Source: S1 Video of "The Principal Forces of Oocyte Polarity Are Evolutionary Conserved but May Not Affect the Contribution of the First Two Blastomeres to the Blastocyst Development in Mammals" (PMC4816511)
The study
The authors cut unfertilized, in vitro matured sheep (ovine) oocytes at metaphase II (MII) into parts defined by their position relative to the meiotic spindle, to compare the maternal mRNA and protein in each part. They also follow sperm entry and the first two blastomeres.

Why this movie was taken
It demonstrates the manual cutting method. Oocytes are wild type, from abattoir ovaries, stripped of cumulus cells and, with pronase, of the zona. A cytoplasmic protrusion holding the spindle and chromosomes is the reference for cutting. Hoechst 33342 stains DNA and is viewed under brief UV. Labels: S, spindle material; NS, near-to-spindle half; FS, far-from-spindle half; 1PB, first polar body. The film is edited, with a drawn, lettered scheme (A-D) at the start and labelled microscope views; the last view has a 200 µm scale bar. Real timing and frame interval are not stated.

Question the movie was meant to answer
How are zona-free MII oocytes divided by hand into S, NS and FS parts, and what do the fragments look like?

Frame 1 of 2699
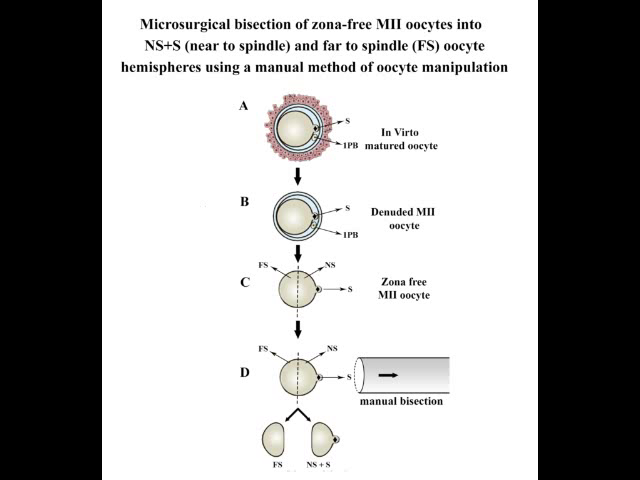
The system is the sheep egg arrested at metaphase II, a large cell that is already asymmetric before any sperm arrives. Its spindle sits under the cortex at one side, beside the first polar body it has just shed, while the rest of the cytoplasm holds the maternal mRNA and protein that will run early development. In mammalian oocytes generally, high CDK1 activity sustained by cytostatic factor holds this arrest until fertilization, and actin keeps the spindle at the cortex.

No living cell is on screen yet; this opening frame is a drawn plan. It shows the oocyte losing its cumulus cells (A to B), then its zona (B to C). The first polar body is no longer drawn at C, presumably because it is freed with the zona. The chromosomes now lie in a small cytoplasmic protrusion, which gives a round, otherwise featureless cell a visible axis. The plan does not say how the protrusion arises. In a closely related bovine protocol it is induced with demecolcine (PMC5570413), which in pig oocytes takes the spindle microtubules apart (PMC3953396), so S may be condensed chromosomes more than an intact spindle. The cut, drawn across that axis, yields a far half without chromosomes (FS) and a near half still carrying them (NS+S).

The experiment can then ask whether maternal products are distributed unequally along this axis. The scheme defines the regions but is not itself evidence of molecular polarity.

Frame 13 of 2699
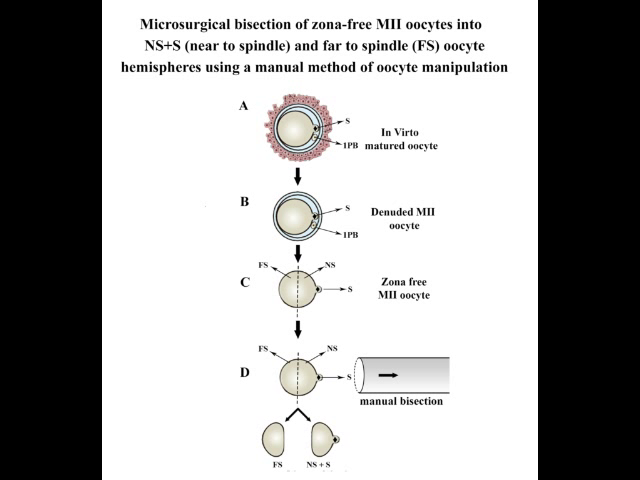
No oocyte has appeared yet: the same drawn plan is still on screen, so this interval says nothing new about how a living egg behaves.

One detail of the plan bears on what follows. At D the tube faces the spindle protrusion, and its arrow points away from the oocyte, so the spindle side is probably drawn into the tube while the far half is left outside. If so, the cell would be stretched along its spindle axis and parted across it. Both halves would then have to reseal their membrane and cortex to keep their maternal mRNA and protein, which the drawing assumes but cannot show. The near half is still drawn with its spindle, so separating S from NS would need a further cut that this scheme does not include.

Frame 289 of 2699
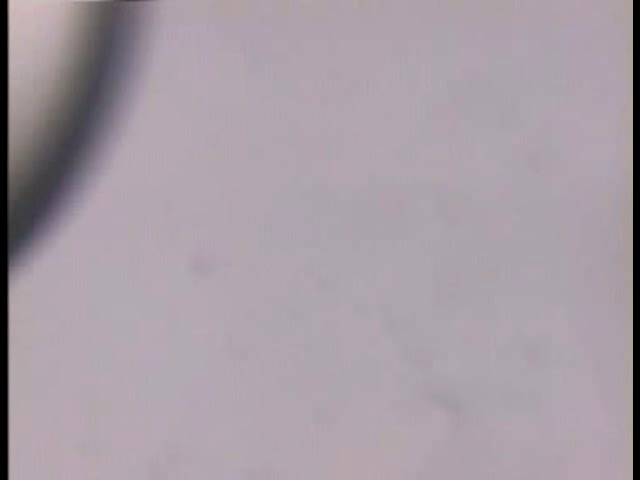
Living zona-free oocytes now appear, and two of them are divided in turn, one per drop. Without the zona, only the plasma membrane and its actin-rich cortex hold the granular cytoplasm. Each intact oocyte is nearly round, with a small pale protrusion that, by the authors' scheme, holds the spindle. No DNA signal confirms this here.

Both cuts follow the same order. The protrusion is turned toward the tube and drawn in, and the near-side cytoplasm bulges down the bore while a smooth far-side dome stays outside. The tube then leaves the drop, and one smaller, out-of-focus body remains there. Next the tube comes back with a second body at its mouth and releases it. The piece left behind is therefore probably FS, and the piece carried in the tube NS+S. The instant of parting is hidden, because the egg is then at or beyond the drop's edge. In a closely related bovine protocol the near half is sucked in and the pipette is pulled from the medium into the oil, which splits the egg (PMC5570413); the same probably happens here.

The second, carried body comes out slightly elongated but with no visible leak, so its membrane has probably closed already. The body left behind is too blurred to judge. The view ends beyond the drop edge as the dish moves on.

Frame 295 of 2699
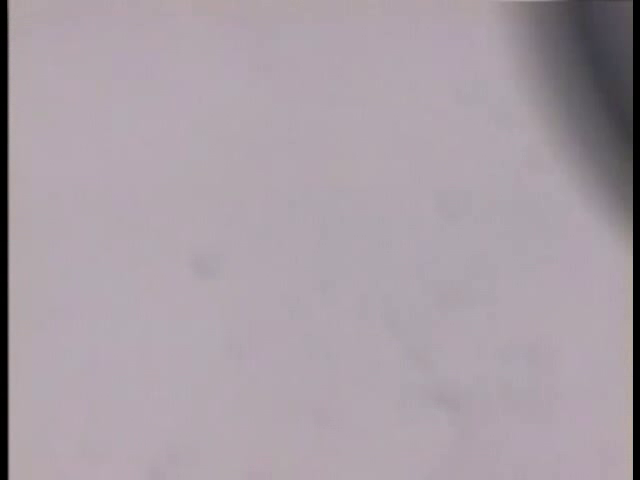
No oocyte or fragment is in view, so this interval shows nothing new about how the egg responds to cutting. One drop edge has left the field and another curved edge has entered on the opposite side, so the dish is probably being moved from one drop to the next. The faint specks stay in place while the edges move, so they lie in the optics and are not cytoplasm shed by a torn cell.

The second oocyte's two pieces were left behind in the previous drop, compact but partly blurred. They must have closed plasma membrane and cortex quickly, since no spreading cytoplasm was seen around them. In other eggs and embryos, large membrane wounds are patched by calcium-triggered vesicle fusion, and actin or actomyosin rings then close the cortex (PMC6223217). Whether these sheep fragments use the same steps cannot be told from their shape alone.

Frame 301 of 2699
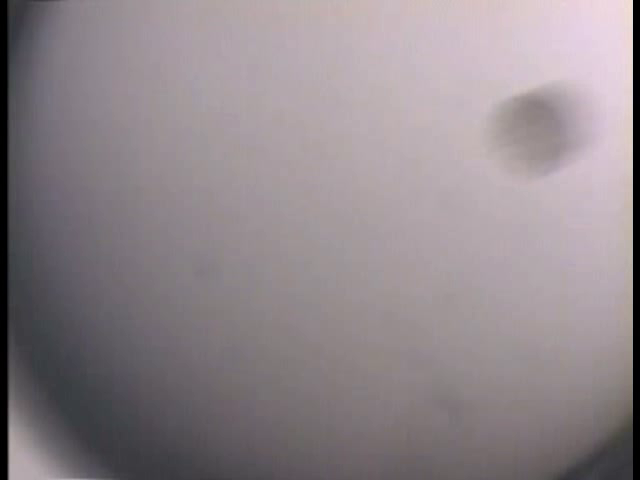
A single cell is now in view in the next drop, probably a whole oocyte awaiting its cut, and its cytoplasm is held together as one compact body. It is about as wide as the earlier intact oocytes and wider than the pieces released after cutting. It came into view because the dish was moved, since the drop edges shifted too. Nothing suggests that the cell itself travelled or changed shape.

The body looks dense because sheep oocyte cytoplasm is rich in lipid droplets and other organelles that scatter light. No trail of granules spreads from it, although the view is too blurred to exclude a small leak. The paler fringe on one side is best read as motion and defocus blur, not as a spindle protrusion or a bleb.

Each drop so far has held one oocyte, and both products of the previous one stayed behind, so this cell is very probably a new egg and not a fragment of the last.

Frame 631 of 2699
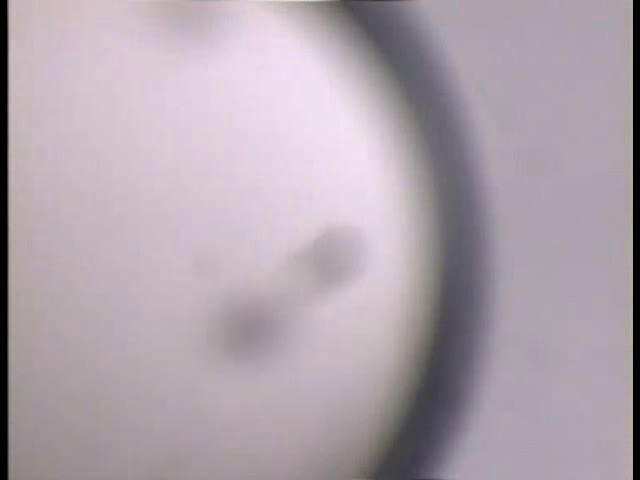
A third oocyte is turned, drawn in and divided, in the same order as the first two. While intact it stays nearly round with evenly granular cytoplasm through repeated nudging and a brief first seating on the tube, from which it comes off whole. This fits a cortex whose actomyosin tension restores the shape after gentle contact. A thin pale wisp at its edge recurs and ends up facing the tube opening, so it is probably the spindle protrusion, although no DNA signal confirms it.

On the second seating the far-side dome stays outside while the near side bulges into the bore. The tube then leaves the drop and one blurred body remains. After the tube has come back into the drop, a second body lies beside the first. FS is therefore probably the piece left behind and NS+S the piece carried in the tube. The parting itself is again out of view.

The carried piece is fairly sharp for a moment, rounded and with no visible leak. At about three quarters of the oocyte's width it would hold roughly two fifths of the volume if both are spherical. It carries a faint pale nub, as expected if it kept the protrusion. The pale tail at the end appears as the dish starts to move and is probably motion blur. The other piece is too blurred to judge.

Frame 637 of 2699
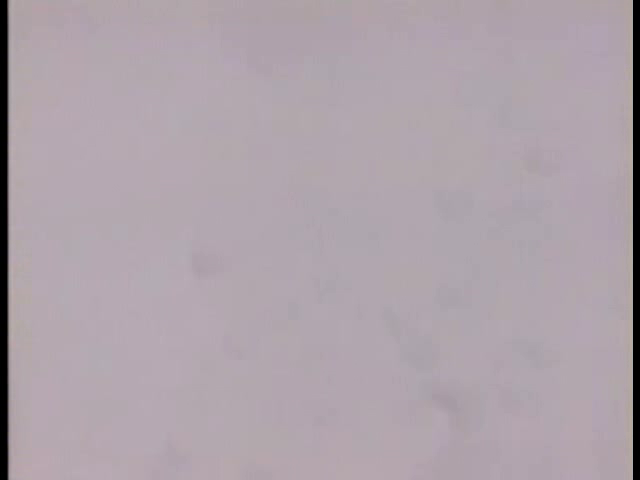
The two halves have left view and no oocyte or fragment replaces them, so this interval shows nothing new about how the egg responds to cutting. Cells and drop edge disappear together within a few frames, so the dish was probably moved; the fragments did not burst or disperse. The faint marks that remain are not shed cytoplasm, since one seen earlier beyond the drop edge keeps its place while everything else goes.

Such a rapid shift makes motion blur the likelier source of the pale tail on the smaller-looking body, weakening the idea of a stretched cytoplasmic strand. That body, released from the tube and briefly sharp just before, already looked rounded, so it had probably closed its membrane. Its order of release and its small nub make it the likely spindle-bearing half. Hoechst-stained chromosomes would be needed to prove that, and a sharp view of its partner to judge FS.

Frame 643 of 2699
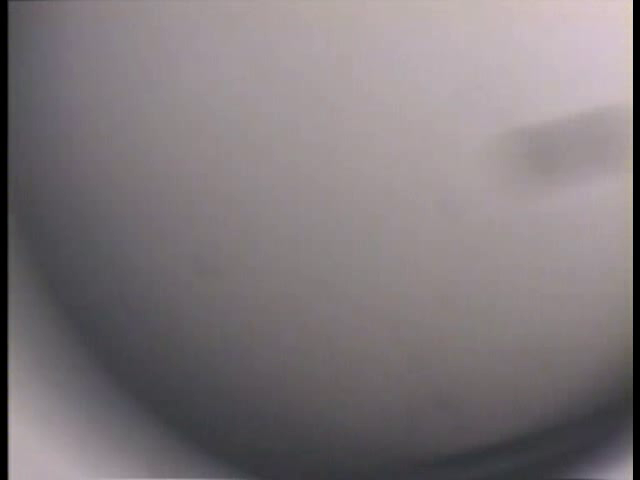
No sharp oocyte or fragment can be made out, so this interval adds nothing on how the egg responds to being cut. The broad curved rim that appears is the edge of a culture drop, far too large to be an oocyte's cortex. The soft streak inside it is probably the next oocyte, smeared by the moving dish. It lies nearly along the direction of travel and its breadth is close to an oocyte's, whereas the tube has always come in steeply through the drop's rim.

The change takes only a few frames, so it reflects a move of the dish and not anything a cell did. Earlier moves from drop to drop also brought in a single smeared oocyte, so another uncut egg is probably about to be handled. The two halves stayed in the previous drop, and a field without sharp cells is no sign that they lysed.

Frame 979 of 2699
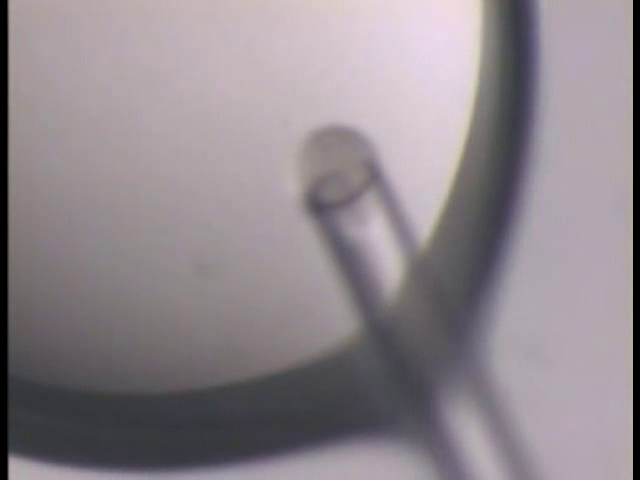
A fourth oocyte is divided, and one of its pieces appears sharply at rest, round and evenly granular with no trail of leaking cytoplasm. This is the best evidence so far that a cut egg recloses its membrane and that cortical tension rounds it up. The oocyte's slightly ragged, pale side faced the tube and went in first. The tube left the drop and one blurred body stayed behind; the tube then came back, and the second, sharp body lay free. By that order the sharp piece is probably NS+S and the blurred one FS.

The sharp piece is about seven tenths of the oocyte's width, so if both are spherical it holds nearer a third than half of the volume. The manual cut may be uneven, or some cytoplasm may be lost.

In the next drop a fifth full-sized oocyte shows a small pointed bulge, probably the spindle protrusion. The tube meets that side, and the cell is partly drawn in, leaving a smooth far-side dome outside. The dome bends without tearing, as a compliant cortex would allow. No Hoechst signal confirms the spindle's position, and this oocyte is still undivided.

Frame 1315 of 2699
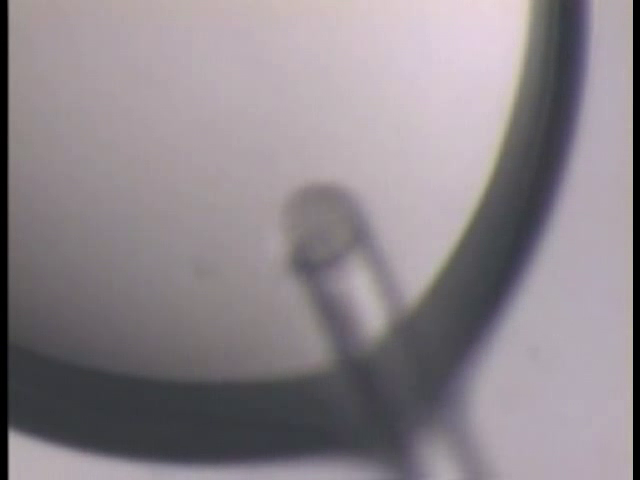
The fifth oocyte, held in the tube when the interval began, is now divided. The tube leaves the drop with one blurred body left behind, returns, and a second body is then at rest beside the first. This second, presumed NS+S piece is smooth-edged and round with no visible leak. At almost four fifths of the oocyte's width it holds about half of the volume, so this cut was more even than the last. The parting was again out of view.

In the next drop the egg's built-in axis is at its clearest. A full-sized, round oocyte with evenly granular cytoplasm carries one small, paler knob, which swings round as the cell is rolled and is finally turned toward the tube. The knob is probably the spindle protrusion, since in mammalian oocytes generally the cortex over the MII spindle is actin-rich and poor in organelles, which would make it look pale. An adhering polar body could look similar, and no Hoechst signal decides between them.

This oocyte looked somewhat elongated while pressed against the tube wall, then round again with its knob intact. Cortical tension probably restored its shape, though overlap with the tube could exaggerate the distortion. It ends partly drawn in, with a smooth far-side dome outside and the knob side presumably within, and is not yet divided.

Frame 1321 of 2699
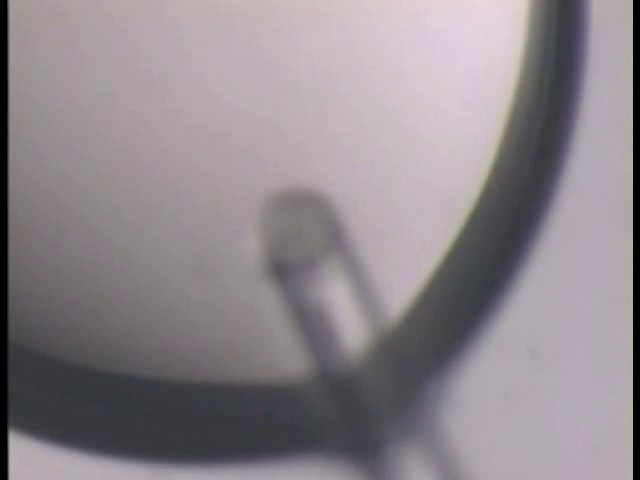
The oocyte stays plugged in the tube mouth and is carried along with it, still undivided as far as can be seen. The tube and the cell's smooth far-side dome shift together by a similar amount while the drop edge stays put, so the operator moved the cell; it did not move or change shape itself. Its cortex, with no zona around it, evidently tolerates the hold and this short sideways drag without visible tearing, and no granular cytoplasm trails into the drop.

The cell's inner edge still lies just inside the mouth, and the bore behind it looks clear where visible, so there is no sign that suction is drawing in more cytoplasm. Steady cortical tension probably balances a gentle pull. In the earlier oocytes two pieces appeared only after the tube had left the drop, which has not happened here, so dragging within the medium is probably not enough to part the cell. Blur hides the presumed spindle knob and could mask a small stretch or leak.

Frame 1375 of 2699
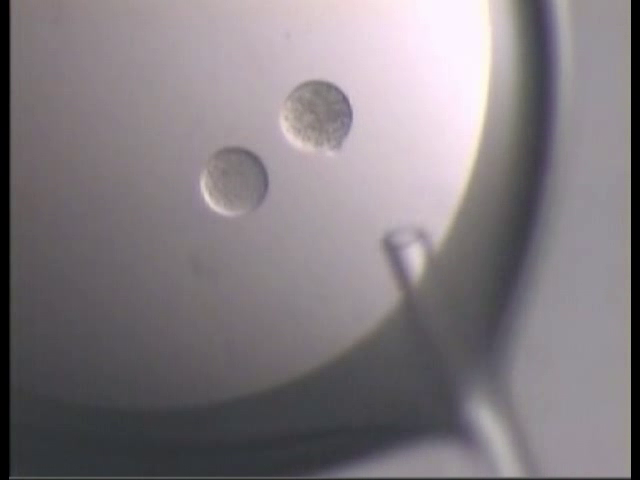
The sixth oocyte is divided, and then two fragments rest as smooth-edged spheres with no visible leak, the strongest evidence so far that both cut halves can reseal and that cortical tension rounds them up. The oocyte in the tube first left one blurred body in the drop; the tube then returned with a second body at its mouth, so the far half is left and the near half carried, as before. The parting was again out of view. A new drawn step (E) then supplies the second cut missing from the first plan: removal of the spindle protrusion from NS+S.

The drawing gives the fragments flat cut faces, yet the living ones show none. Only one bears a small knob, so it is probably NS+S and its partner FS, although no Hoechst signal confirms this and the edit does not tie them to the oocyte just cut. Their diameters are nearly equal, which suggests an even cut. NS+S looks coarser inside than FS, which may be slight focus difference or uneven organelles. The knob's persistence suggests that the spindle-associated cortex can survive bisection. A narrower tube has entered but touches neither fragment, so the spindle is not yet removed.

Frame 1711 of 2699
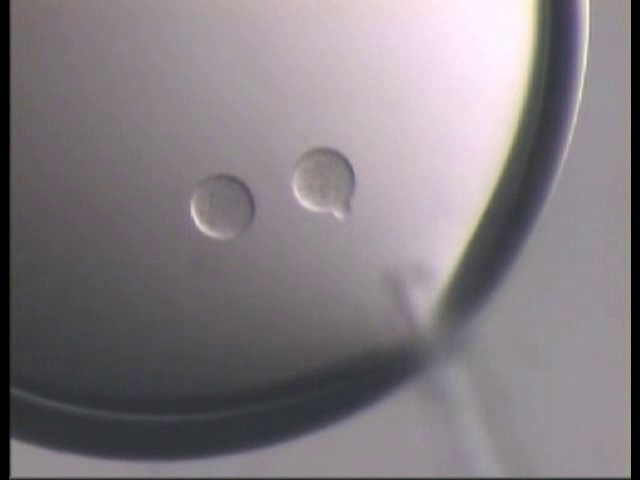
The spindle-bearing half now yields a third part: its protrusion is pinched off as a small, separate body, leaving NS and S beside FS. The narrower tube takes the knob, lifts the fragment and leaves the drop, and a blurred larger body stays behind without its tube. The tube then reappears at the drop edge with a small sphere at its mouth, so S was the piece held inside. The order repeats the first cut on a smaller scale, and the parting itself is again out of view. After the larger fragment is rolled back beside FS, all three bodies are sharp and smooth-edged with no visible leak, and NS shows no knob. Membrane closure and cortical rounding therefore probably work even in a tiny piece.

The small sphere is a little over two fifths as wide as its partners, about 8% of the volume of FS, and looks wider than the knob had been. S therefore probably carries some adjoining cytoplasm and cortex along with the chromosomes, although no Hoechst signal confirms them.

Another FS-like and NS+S-like pair follows. Its knob already sits on a short, narrow neck when the pair comes into view, and it appears as a tapered stalk once the fragment has been rolled. The narrowing is therefore not a fresh tug by this tube, though handling during the first cut could have caused it.

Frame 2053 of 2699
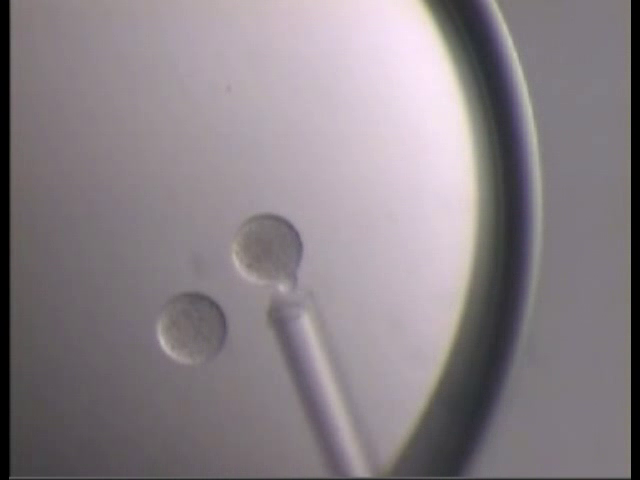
A second spindle-bearing half gives up its S fragment here, and a third is being drawn toward the same fate. The tube seats on the stalked knob, lifts the fragment and leaves the drop; the larger body stays behind, blurred, and the small one then lies free near the returning tube. NS is next rolled back beside FS and comes into focus as a round, smooth-edged body with no knob and no visible leak, so its wound has probably closed. It stays nearly as wide as FS.

S is a little under two fifths as wide as FS, roughly 5% of its volume. It is not a plain sphere: a small bright nub sticks out of its rounded body, as if the protrusion kept some of its shape after being pinched off.

Another pair follows, and one fragment has a small point on its edge. The tube rolls the fragment until the point faces the opening, where it shows as a pale knob on a tapered neck while the body stays round. Because the neck lengthens and shortens as the fragment turns, part of the change is viewing angle, though suction could also strain the protrusion's cortex. A narrow neck would limit the wound and the NS cytoplasm lost. The neck is still attached, with no visible leak, and no DNA signal confirms the spindle's place.

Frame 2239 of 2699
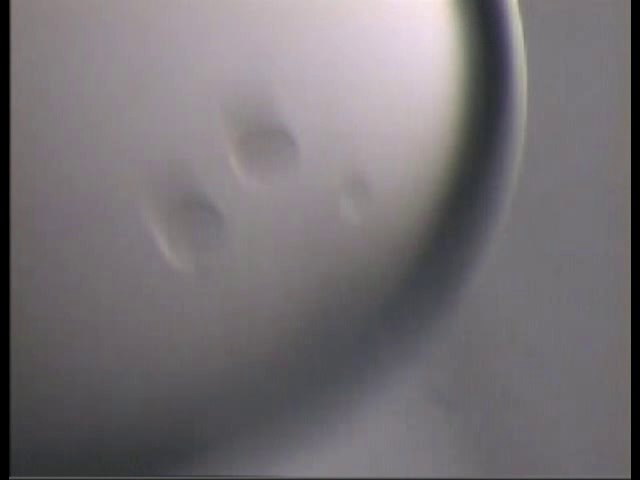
The third spindle-bearing half has now given up its S fragment, since two larger bodies and one much smaller one lie in the drop, sharp enough to judge before the last blur. The protrusion first comes free of the tube still drawn out as a pale stalk with a knob at its tip, so the taper does not need continuing suction. It may be the protrusion's own shape, or cortex that recovers slowly from a tug.

The fragment is rolled, seated again with the stalk presumably inside, and lifted out of focus. Shortly afterwards a small body lies free in front of the tube while the larger one is a blur beside FS; the parting falls between these views. NS is then rolled back into place. It looks slightly oval and a little out of focus, with no knob and no visible leak, so it has probably closed. S is about half as wide as FS, roughly a tenth of its volume, the largest S so far, and keeps a bright nub on one side. More NS cytoplasm therefore goes with the chromosomes in some cuts than in others.

The untouched FS-like half stays round throughout, as expected of a resealed cortex. The blur at the end comes as the dish begins to move. No Hoechst signal shows where the chromosomes went.

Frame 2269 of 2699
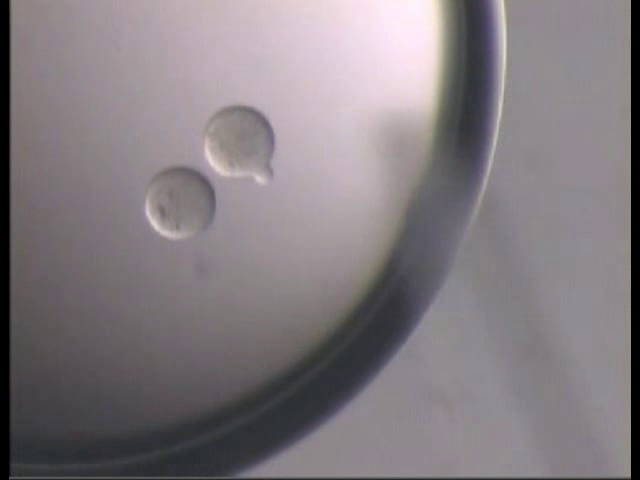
A fourth fragment pair now lies in a fresh drop, and each half holds itself as a smooth, granular sphere with no visible leak, so resealing and cortical rounding look repeatable. The halves are nearly equal in width, suggesting an even cut. Only one bears a protrusion, so it is probably NS+S and its partner FS, although no Hoechst signal confirms this.

The protrusion is a short stalk with a slightly rounded tip, and it is present while the narrow tube is out of focus and touching neither fragment. This favours the stalked form being the protrusion's own shape, or a lasting effect of the first cut, over a fresh tug. The knob is only about a quarter as wide as its fragment, narrower than the earlier S pieces, so removing S probably takes adjoining cytoplasm too.

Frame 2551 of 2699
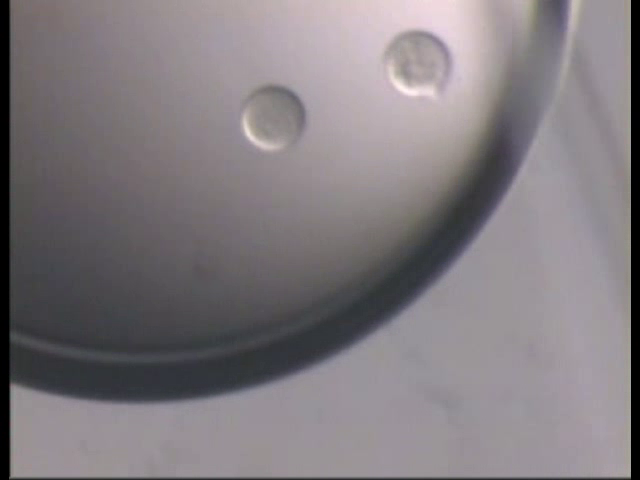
The fourth spindle-bearing half gives up its S fragment, leaving three closed-looking bodies. The operator rolls the fragment until its protrusion faces the narrow tube and seats it once, but it comes off whole, now with a rounded knob on a narrow neck. Seated again, it is carried out of focus and the tube leaves the drop. A small body then lies near the drop edge and a blurred larger one beside FS; the parting is again out of view. NS is rolled back until it almost touches FS and comes into focus, slightly oval, with no visible knob. Neither piece trails granules, so both probably resealed.

S is about a third as wide as FS, roughly 4% of its volume, while NS stays nearly as wide as FS. S again has a bright nub, so it is not a plain sphere. The operation therefore probably takes the chromosomes with little cytoplasm, leaving most maternal mRNA and protein in NS, unless they are concentrated beside the chromosomes.

A fifth pair follows: its FS-like half lacks the dark specks of the last one. Its presumed NS+S half bears a short, pointed protrusion with no tube touching it, so the shape persists without a pull but varies between eggs. No Hoechst signal places the chromosomes.

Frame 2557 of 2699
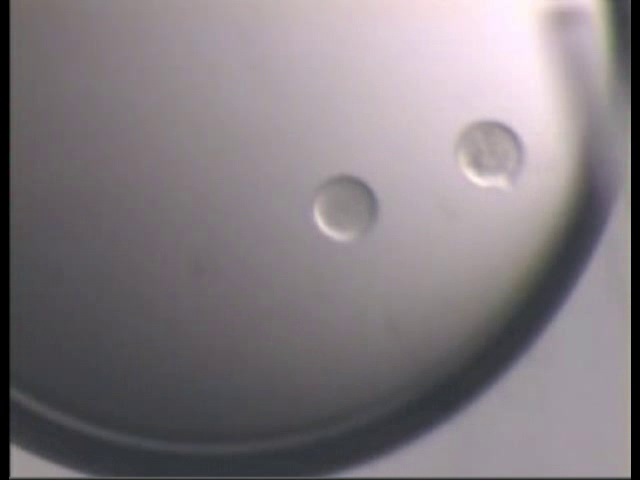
The fifth fragment pair shows no visible change: both halves stay round and closed, and the presumed NS+S half keeps its short, pointed protrusion. The two fragments and the drop edge shift together while the gap between the halves stays the same, so the operator moved the dish and neither fragment travelled or rolled. The protrusion also points the same way as before, and no tube touches it, which adds slightly to the view that its shape holds without a pull. Because the medium moved with the cells, this was a gentle ride and hardly tests how strong the resealed cortex is.

The NS+S half looks patchier inside than its smoother FS-like partner. The first pair showed the same contrast, but the third showed little and in the fourth it was FS that carried dark specks. The pairs therefore do not agree on a visible organelle difference along the egg's axis, and focus or variation between eggs could explain it. The spindle has not been removed, and no Hoechst signal confirms its place.

